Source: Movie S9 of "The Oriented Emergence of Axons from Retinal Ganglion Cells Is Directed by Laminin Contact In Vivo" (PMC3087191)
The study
The authors image zebrafish retinal ganglion cells (RGCs) in living embryos and in dissociated culture, and ask whether intrinsic polarity or outside cues, in particular the extracellular matrix protein Laminin 1 (Lam1), affect where the axon forms.

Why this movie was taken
It is a culture test with a centrosome marker. RGCs from ath5:GAP-RFP/Centrin-GFP double transgenic embryos were dissociated and plated on poly-L-lysine scattered with Lam1-coated polystyrene beads about 1 µm across. Magenta is membrane-targeted RFP, outlining the RGC; green is Centrin-GFP, marking the centrosome. Beads show by autofluorescence; the white circle marks a clump of two beads. The paper does not identify the separate green object at lower left in the first frame. Single panel, time-lapse, 32 frames; the printed clock (h:min:s.ms) runs from 0 to about 15 h 30 min, so roughly 30 min per frame. No scale bar is visible in the frames seen.

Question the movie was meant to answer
Does contact with a Lam1-coated bead affect the position of the centrosome, the cell body or the neurites of a cultured RGC, and if so how?

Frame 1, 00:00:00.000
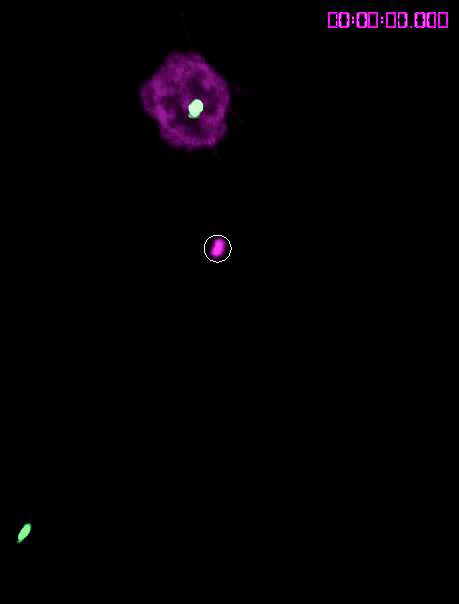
This retinal ganglion cell (RGC) has been cut off from its neighbours and is in an unpolarised state, with no process that can be called an axon. In the retina, an RGC normally sends its axon from its basal side, next to the Laminin-rich basal lamina, while its centrosome starts out apically. Dissociation removes that layout, and the poly-L-lysine substrate gives adhesion without a directional cue. The Lam1-coated beads restore Laminin as a point source, so the experiment can ask whether local contact, probably sensed through integrin-type receptors, reorganises the cytoskeleton, centrosome and neurites. The centrosome matters because it can organise microtubules, and its role in choosing the axon site is debated in other neurons.

GAP-RFP outlines a rounded soma with several faint, thin protrusions, probably filopodia, pointing in different directions, including two short ones on the bead-facing side. Centrin-GFP marks a centrosome near the middle of the soma in this view, with no clear bias to one edge; its height in the cell cannot be judged. The circled two-bead clump lies about one cell diameter away, and no visible protrusion reaches it. This is therefore a pre-contact baseline. The separate GFP-positive object lies outside the cell and remains unidentified.

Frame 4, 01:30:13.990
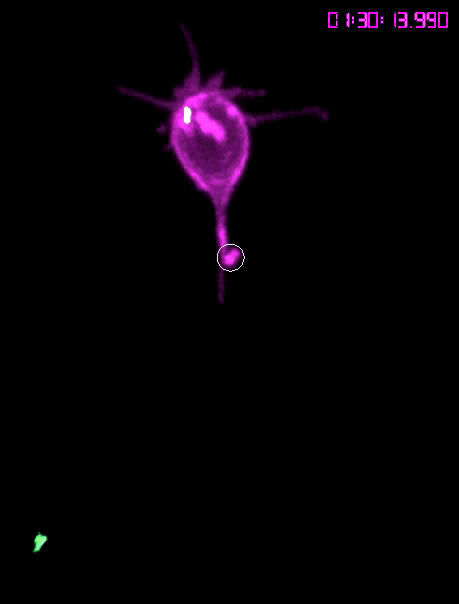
The RGC has made its first contact with the Laminin beads and is now polarising along that line. For the first hour it sampled its surroundings: the soma changed shape, and thin GAP-RFP protrusions appeared and disappeared on several sides without visibly reaching the beads. By 01:30 one process touches the clump and runs past it. It is thicker between soma and beads than beyond them, the other bead-facing protrusions are gone, and the soma has become teardrop-shaped and moved closer. Probably integrin-type adhesion stabilises this process, favouring microtubule entry, while tension draws the soma forward. Calling it an axon is premature.

Centrin-GFP lies on the side away from the beads, beside bright internal membrane that may be Golgi or endosomes. The centrosome had already shifted there by 00:30, before visible contact, so contact did not cause that move. It also shows that this process can form without the centrosome at its base.

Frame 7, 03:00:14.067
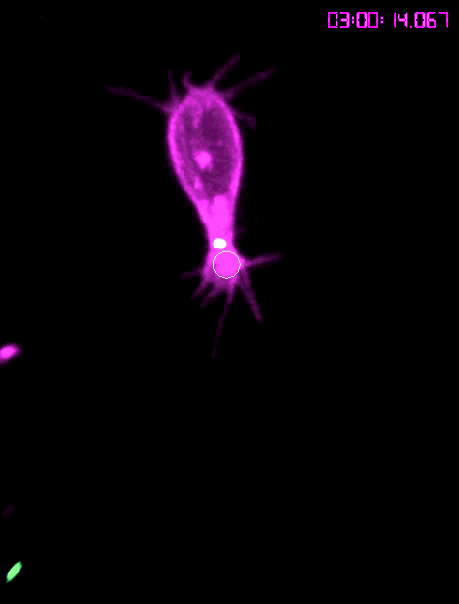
The RGC is reorganising its interior toward the Laminin contact, and the contact site changes first. By 02:00 the process tip has spread around the beads into a growth-cone-like structure with radiating filopodia, and GAP-RFP membrane has gathered there, while the Centrin-GFP-marked centrosome is only partway along the side of the soma. The centrosome reaches the base of the process by 02:30 and sits inside it, right beside the beads, by 03:00. This order strengthens the view that the centrosome follows the process rather than setting its site.

The rear of the soma barely moves, so the centrosome is not simply carried by cell displacement. Microtubules anchored near the adhesion may be reeling it in through cortical dynein, though actomyosin flow could contribute. Bright internal membrane, perhaps Golgi or endosomes, collects just behind it. The soma then elongates and the neck widens, while the dark, probably nuclear region lags, resembling the centrosome-first order of some migrating neurons. One cell cannot prove that Laminin, rather than bead contact, is the cause.

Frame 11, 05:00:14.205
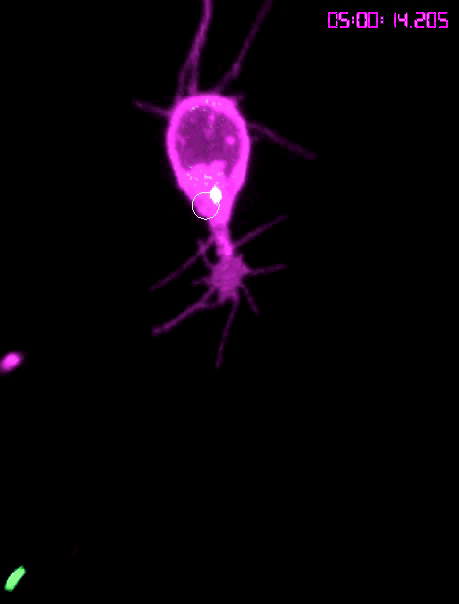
The RGC has reversed its stretch toward the beads, yet the centrosome ends up beside them again. At 03:30 Centrin-GFP still touches the clump. By 04:00 the soma has shortened and the centrosome has dropped back into it, while the beads, lagging behind, have begun to slip rearward along the process. By 04:30 the beads have moved back to the soma edge, while the growth cone has stayed almost in place, exposing a slender shaft. The centrosome then moves forward to the beads by 05:00 while the soma hardly shifts, so it seems to re-engage the contact.

The beads are therefore cargo rather than a fixed anchor, probably drawn rearward by actin flow coupled to Laminin receptors, or by contraction of the neck. This weakens my earlier idea that the beads tow the soma, and the nucleus did not follow the centrosome as in migration. Internal membrane now packs between the nuclear region and the centrosome, at the base of the process. This neurite is axon-like, but long processes from the opposite side leave its identity open.

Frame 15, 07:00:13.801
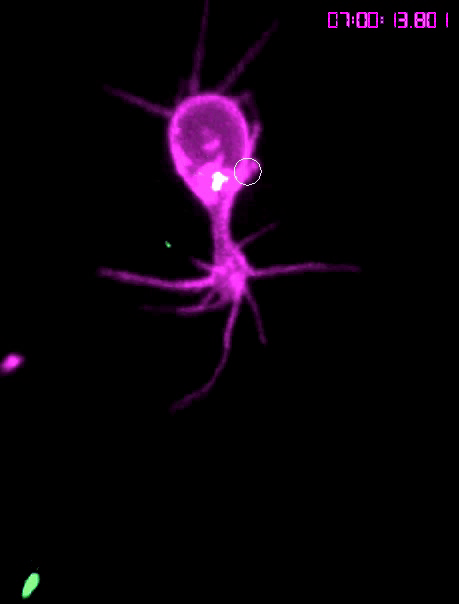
The RGC keeps its neurite even though the Laminin beads have left its base, so the process no longer seems to need the beads at its tip or neck. By 05:30 the clump has crossed to the other flank of the soma, where it stays, probably carried by cortical actin flow or membrane coupled to Laminin receptors. The centrosome shifts toward that flank and lies against the beads at 05:30 and nearly so at 06:00, as expected if the contact still attracts it.

The pairing then loosens: at 06:30 the Centrin-GFP signal is broader and displaced toward the nuclear region, and by 07:00 it is compact again at the neurite base, slightly apart from the beads. Internal membrane, possibly Golgi, stays there too. With beads and neurite base so close, their pulls are hard to separate.

The growth cone reshapes and extends longer filopodia but hardly advances, while the opposite processes look thinner. That favours this neurite as the axon without proving it.

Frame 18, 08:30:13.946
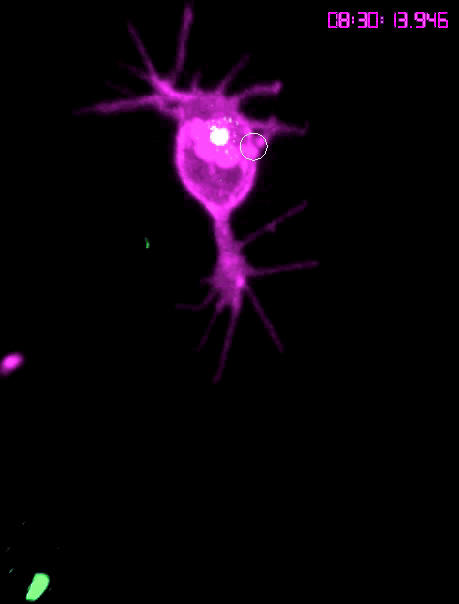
The RGC has turned its internal axis around: the centrosome and the internal membrane, possibly Golgi, leave the neurite base for the opposite half of the soma. The Laminin beads move before the centrosome, sliding farther from the neurite along the flank by 07:30 while Centrin-GFP stays put. In that same interval internal membrane already stretches in a column through the soma. Centrin-GFP then reaches bead level by 08:00 and lies slightly beyond it at 08:30, with the dark, probably nuclear region now facing the neurite. The soma outline hardly shifts, so this is internal transport, perhaps dynein pulling on microtubules.

That order fits a centrosome following the beads, but it does not touch them, and the side it approaches is also producing new protrusions. By 08:30 these arise from a flattened, growth-cone-like sheet, which could itself attract the centrosome. Small Centrin-GFP puncta, perhaps centriolar satellites or aggregates, appeared there beforehand.

The original neurite persists without a centrosome at its base. Its shaft keeps nearly the same width, but the growth cone and its side processes shrink to less than half their earlier area. The renewed opposite growth weakens my case for it as the axon.

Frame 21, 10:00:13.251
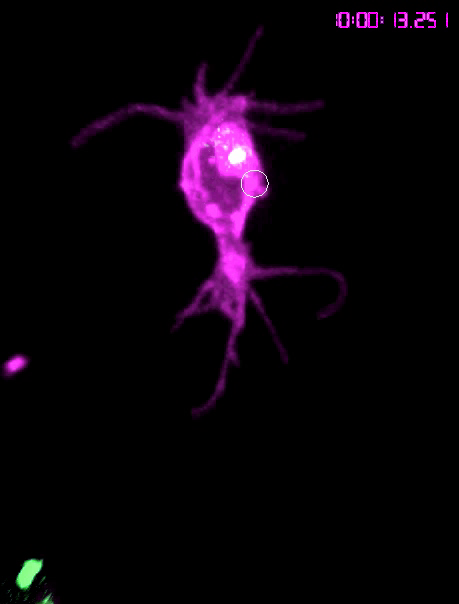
The RGC turns its internal axis again, partly back toward the Laminin beads, and again the beads move first. By 09:00 the clump has slid along the flank toward the original neurite, while the centrosome stays deep in the opposite half, farther from it than before. By 09:30 Centrin-GFP and the surrounding internal membrane have swung to the bead-bearing flank, with the dark, probably nuclear region now on the other side. They stay there at 10:00, the centrosome nearer the beads but not touching them.

The opposite sheet keeps its processes throughout, so it cannot alone explain this turn. That modestly favours bead-linked pulling, perhaps by cortical dynein, although general rotation of the cell contents would look similar.

The original neurite also recovers: its shaft thickens as the soma stretches into it, its growth cone widens and a leading protrusion lengthens. Membrane gathers at its base and beyond, possibly supplying growth. The earlier shrinkage of its growth cone was therefore not the start of withdrawal, but axon identity remains unsettled.

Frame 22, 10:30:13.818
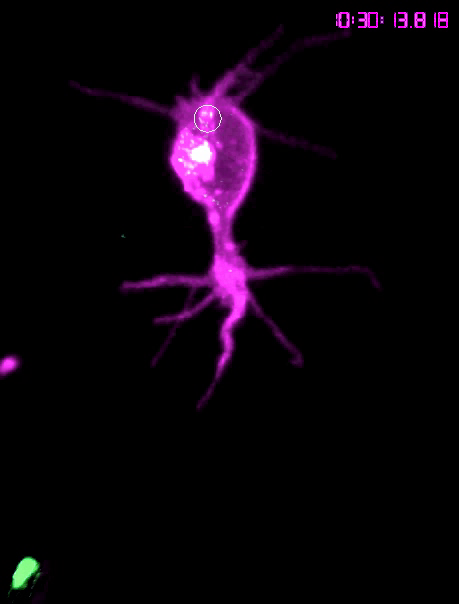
The RGC appears to rotate its soma contents and the attached Laminin beads together, by about 140 degrees, or two fifths of a turn. The beads pass from the flank to the base of the opposite sheet, while Centrin-GFP and the surrounding internal membrane swing to the other flank in the same sense and the dark, probably nuclear region takes their former side. The centrosome stays about as far from the beads as before, without touching them. Such joint rotation, perhaps driven by actin flow or by dynein acting on microtubules, weakens my earlier preference for beads pulling the centrosome. With 30 minutes between frames, however, the route and order are unseen.

The neurite does not turn with the soma, so its site no longer depends on where beads or centrosome lie. Its shaft slims as the soma rounds back, while its growth cone fills with membrane, extends more side processes and thickens its leading protrusion without advancing the tip. That looks like consolidation, perhaps as microtubules enter, but processes persist at the opposite pole too.

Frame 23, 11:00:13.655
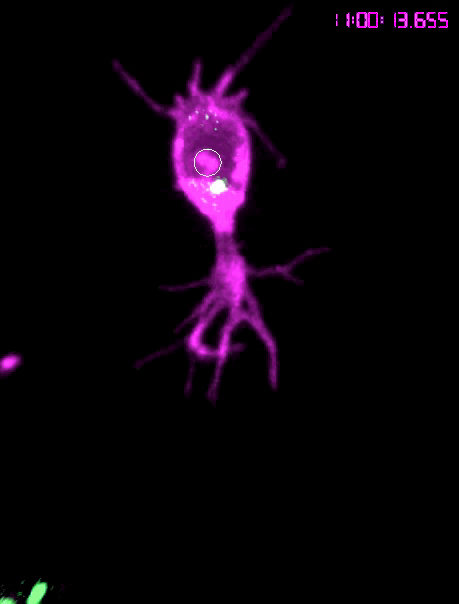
The RGC brings its centrosome back to the original neurite, and the axis of its contents again runs along that process. Centrin-GFP and the internal membrane, possibly Golgi, move from the flank to the neurite base, and the dark, probably nuclear region now faces the opposite pole. By the shortest route this continues the earlier rotation, but the Laminin beads leave the edge of the soma: they cross from the opposite sheet to overlie the nuclear region, ending nearer the centrosome. A turn in the plane of view alone cannot explain both moves. The beads may ride over the cell surface, perhaps on actin flow, while the contents turn beneath; or the soma may also tumble in depth, which this view cannot show. The centrosome could be following either beads or neurite.

Membrane packs the neurite base, while the growth cone loses brightness and its thick leading protrusion gives way to several branches, one looped, without net advance. That weakens my reading of consolidation: the growth cone is still exploring. The opposite processes are shorter overall, tilting the asymmetry toward this neurite.

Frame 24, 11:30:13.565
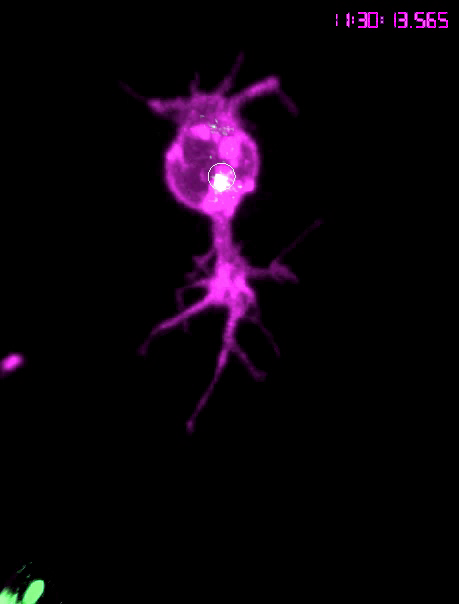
The RGC brings its Laminin beads and centrosome together again, but this time mainly the beads move. They cross from over the probable nucleus to overlap Centrin-GFP at the neurite side of the soma, while the centrosome shifts only slightly. This weakens the idea of a centrosome simply following the beads: cortical actin flow could carry them over it. If the cell has engulfed them, dynein could instead haul them along microtubules toward the centrosome. The overlap is a projection, so neither contact nor uptake is shown.

The soma rounds up, probably through cortical tension, and its neurite-side taper withdraws, exposing more slender shaft. The dark, probably nuclear region shifts to one flank, and internal membrane now also lies in patches on the opposite side, so the contents are still rearranging.

The growth cone regains a bright, membrane-rich centre, loses its loop and sends one leading process farther out. At the opposite pole, the longest process is gone but thicker, shorter arms persist, so the cell still favours the original neurite without becoming unipolar.

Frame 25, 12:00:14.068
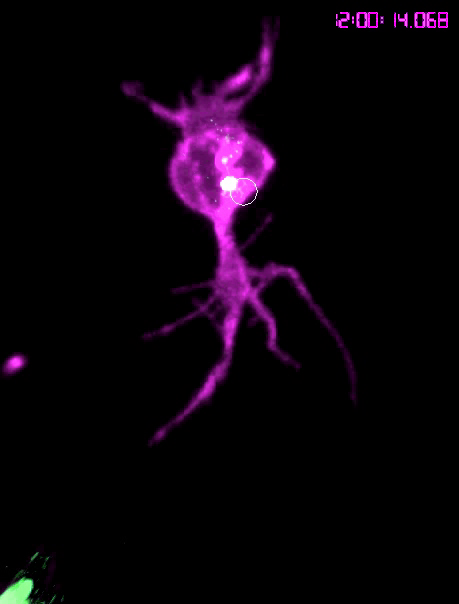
The RGC is putting its growth into fewer, longer branches. Membrane drains from the growth cone's bright centre and many short side processes are lost, while the leading process thickens along its length and its tip advances modestly. One side branch becomes a long, curved process. Probably microtubules and membrane are entering selected branches, though only the membrane is labelled.

The Laminin beads slip off the centrosome toward the nearby flank, while Centrin-GFP stays compact near the neurite base and shifts only slightly. Again the beads are the more mobile partner, so last interval's overlap was not a lasting attachment. This weakens the idea of dynein hauling them to the centrosome and fits drift along the cell surface better.

Internal membrane gathers into a column from the opposite pole to the centrosome, with Centrin-GFP puncta along it, perhaps satellites on microtubules. The opposite pole also regrows a long arm, so its earlier shortening was temporary and the cell is still not unipolar.

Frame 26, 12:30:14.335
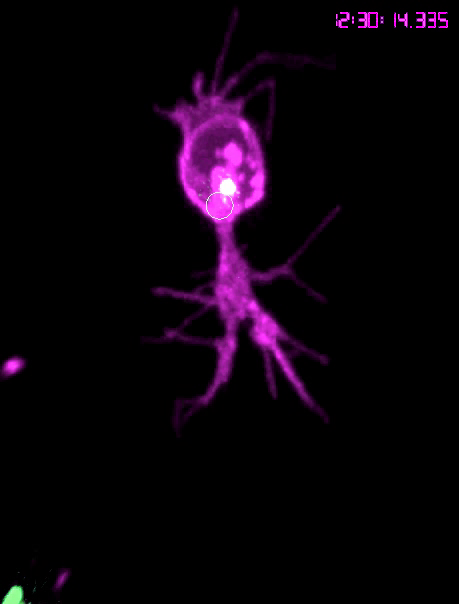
The RGC switches growth between sister branches while its internal axis realigns with the original neurite. The leading process shortens and ends in a thin fork, and the long curved branch is replaced by a short, forked one. A neighbouring branch swells with GAP-RFP membrane and lengthens, forming what looks like a secondary growth cone. My idea of growth settling into selected branches was premature: they still compete, probably for microtubules and membrane.

The Laminin beads slide along the soma edge to the neurite base, while Centrin-GFP hardly moves. The beads again do most of the moving, ending between the centrosome and the neurite without clearly touching the centrosome. The internal membrane column breaks into a mass at the centrosome and separate patches, Centrin-GFP puncta now cluster near the centrosome, and the dark, probably nuclear region faces the opposite pole.

That pole exchanges its thick arms for mostly thin, filopodium-like processes, so the asymmetry again favours the original neurite, though earlier reversals urge caution.

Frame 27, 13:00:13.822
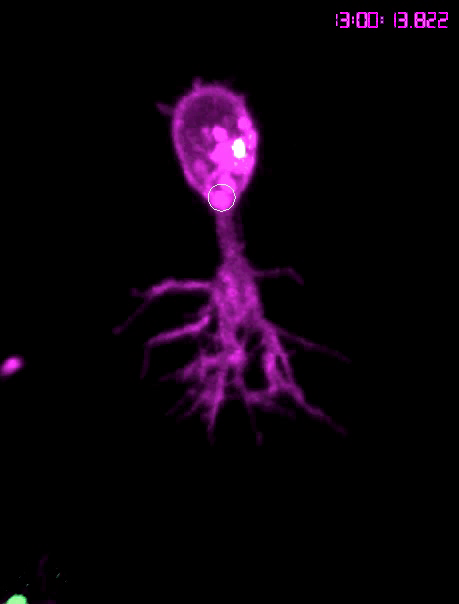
The RGC is now close to unipolar: it withdraws the opposite processes to a few short stubs, while the original neurite expands its growth cone. This is the strongest asymmetry so far and favours this neurite as the axon, though that pole has regrown before. The soma also shifts slightly toward the withdrawing side, taking over the area of the former sheet and exposing more neurite shaft, perhaps through cortical contraction.

The growth cone turns from two main branches into a broad fan of fine, partly looped processes, and the swollen secondary growth cone loses its bright centre. Its front hardly advances, so this looks like renewed exploration, probably driven by actin.

The Laminin beads stay at the neurite base, but this time the centrosome leaves them: Centrin-GFP moves back toward one flank with much of the internal membrane, farther than the soma shifts. Bead proximity therefore does not hold it, and polarity sharpens without a centrosome at the neurite base.

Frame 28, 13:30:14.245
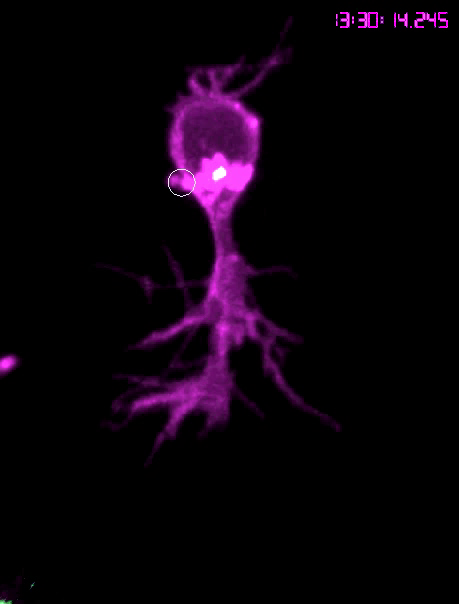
The RGC appears to turn its soma contents and attached Laminin beads together again, by roughly 50 to 75 degrees in the same sense. The beads pass from the neurite base to the adjacent flank, Centrin-GFP moves from the other flank to the neurite base, and the dark, probably nuclear region settles at the opposite pole. This revives joint rotation, perhaps driven by cortical actin or dynein, and weakens a bead-specific pull: the centrosome nears the neurite base just as the beads leave it. The clump again bulges beyond the soma outline, as it did on the flank hours earlier, which favours surface attachment over uptake. Internal membrane, possibly Golgi, packs between nucleus and neurite.

The neurite holds its place. Its fan of fine processes condenses into a thicker trunk whose front bends to one side, with only a modest advance, so growth may be concentrating there. The opposite pole regrows several thin processes, one long, so the near-unipolar state I described was temporary, though the asymmetry still favours the original neurite.

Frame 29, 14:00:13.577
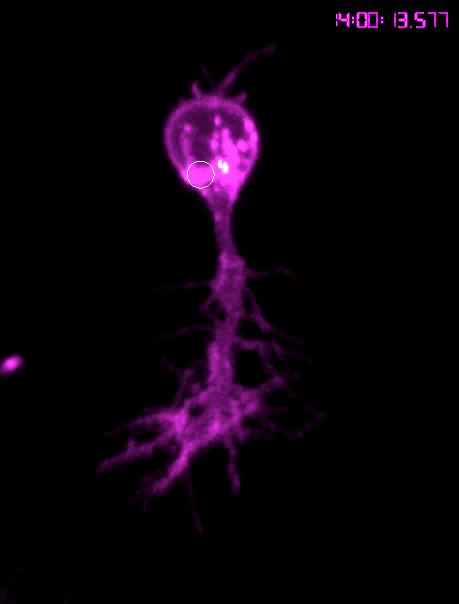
The RGC now extends its original neurite, rather than only remodelling it. The broad part of the growth cone moves forward by nearly half a soma diameter, with a fine filopodium reaching farther, while the shaft and soma hold their positions. Behind it, thick side branches thin or disappear and the long flank branch gives way to fine, looped processes, leaving a narrower, continuous trunk. Probably microtubules and membrane fill this trunk as actin protrusion rebuilds the fan ahead. This supports the growth concentration suggested last interval and strengthens the case for an axon, especially as the opposite processes become fewer, although one long arm persists.

The Laminin beads slip partway back toward the neurite base, nearer the centrosome, which barely shifts; its Centrin-GFP signal resolves into separate spots, perhaps the two centrioles. Internal membrane leaves its compact mass for patches along the far flank. These small shifts could be a partial reverse turn, but the neurite advances with that membrane dispersing, so a packed base is not required.

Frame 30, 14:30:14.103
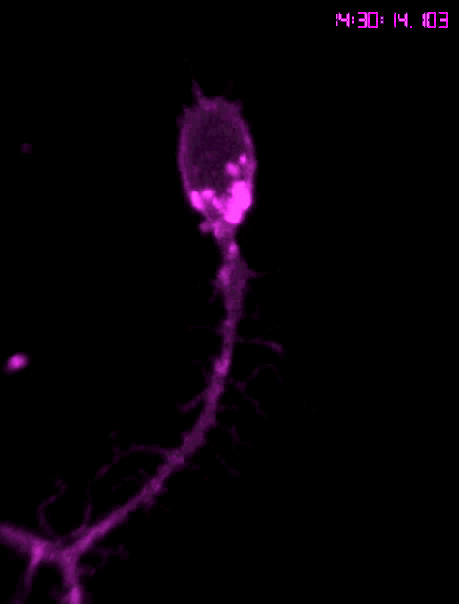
The RGC has switched from slow exploration to rapid outgrowth, and this is the strongest evidence yet that the original neurite is its axon. The front advances by at least one and a half soma diameters in one interval before passing out of view, against about half a diameter before. In cultured zebrafish RGCs, one neurite likewise suddenly outgrows the others after a phase of alternating growth and retraction [PMC1636330], so this may be that transition. The broad growth cone gives way to a slender shaft with a forked distal end, and most lateral processes become short and thin. Probably microtubules bundle in the shaft while actin protrusion moves on with the front. Fluorescence drops across the field, so the loss of the finest processes may be exaggerated.

The soma narrows and lengthens along the neurite axis, perhaps under tension from the advancing tip. Internal membrane, possibly Golgi, gathers again at the neurite base, with GAP-RFP patches along the proximal shaft that may be carriers. The dark, probably nuclear region fills the rest, and the long opposite arm is gone, leaving short stubs.

Centrin-GFP, which had been fading, is not detectable and the beads are unmarked in this frame, so neither can be placed or linked to this growth.

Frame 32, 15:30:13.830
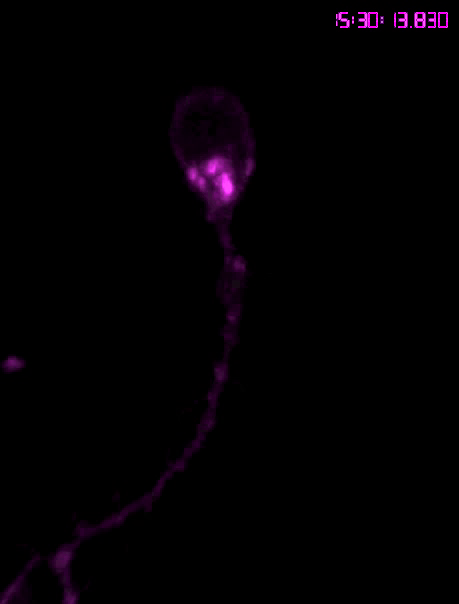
The RGC now holds a unipolar shape: it keeps the original neurite as its only visible long process, and no opposite arms can be seen to regrow. The opposite pole is nearly smooth at 15:00 and smooth at 15:30. This strengthens the case for an axon, though molecular identity is untested. The shaft narrows and shows small swellings, probably from microtubule bundling and transported membrane, while both distal branches still pass out of view and one swings to a new course. Further advance therefore cannot be measured. General dimming, shared by a bead-like object outside the cell, may exaggerate the thinning and the loss of fine processes.

Internal membrane, possibly Golgi, stays at the neurite base, with the probable nucleus opposite, a steadier axis than before. Centrin-GFP and the beads remain unresolved, so their final positions are unknown. Overall, Laminin-bead contact preceded strengthening of this neurite and early centrosome recruitment, but later the neurite persisted as both moved elsewhere. That fits a local, early cue, although one cell without an uncoated-bead control cannot prove it, and cultured RGCs commonly become unipolar within a day [PMC1636330].

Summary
An isolated RGC must select one axon from several dynamic processes. Laminin may bias this by stabilising adhesion, with actin and microtubules then reshaping the cell. At 00:00 the soma was rounded, with only faint protrusions. By 01:30 one process had touched the beads and the soma had tapered and moved about a quarter of a diameter toward them, while the centrosome lay on the far side. A growth-cone-like structure spread there by 02:00, and the centrosome reached the neurite base by 02:30 and the beads by 03:00.

The beads then slipped back along the process (from 04:00), reached the soma (04:30) and moved around it. The centrosome returned to them at 05:00, but later the two repeatedly separated. Internal membrane, possibly Golgi, often accompanied the centrosome. The neurite kept its site while opposite processes grew and withdrew. It advanced by about half a soma diameter at 14:00, then by at least one and a half by 14:30, leaving view. At 15:30 the cell was unipolar, with this axon-like neurite as its only visible long process.

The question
Partly. Contact preceded strengthening of one neurite, and the soma moved toward the beads' original site around first contact (01:30). The centrosome was then recruited to the contact (02:30–03:00) and returned at 05:00. Since the process reached the beads while the centrosome was opposite, a centrosome at its base was not needed to start it; in the living retina the axon also emerges opposite the centrosome [PMC1636330]. The later relationship was loose: from 04:30 to 14:00 the centrosome was usually in the bead-facing half of the soma, but both also favoured the neurite side, and they were at times half a soma diameter apart. It approached the opposite pole at 08:30 and left beads at the neurite base at 13:00. The same neurite elongated by 14:30, consistent with an early, lasting bias. Final centrosome and bead positions are unresolved. One cell without uncoated beads cannot show that Laminin was the cause.

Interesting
1. The soma contents and beads appeared to turn together while the neurite stayed fixed (10:30, 13:30). Cortical flow or dynein might drive this, separating neurite site from internal orientation. Moderate confidence in reorientation, low in mechanism. Test with nuclear and microtubule labels, faster 3D imaging and acute actin or dynein inhibition.

2. The beads moved from growth cone to soma and then around it, while the neurite survived. This could reflect retrograde actin flow coupled to Laminin receptors, with the contact leaving a lasting trace. High confidence in transport, low in memory. Test by removing beads with optical tweezers after timed contacts, with uncoated controls and integrin blockade.

3. The growth cone explored for about 12 hours, then suddenly elongated (14:00–14:30) as opposite arms disappeared and internal membrane regathered at its base. This resembles the sudden start of axon growth known in cultured RGCs [PMC1636330], and an RGC in Movie S1 elongates similarly without marked beads, so beads may bias the site rather than trigger the switch. High confidence in the speed change, low in cause. Test with microtubule plus-end, Golgi and axon markers, and local microtubule or secretion inhibition.

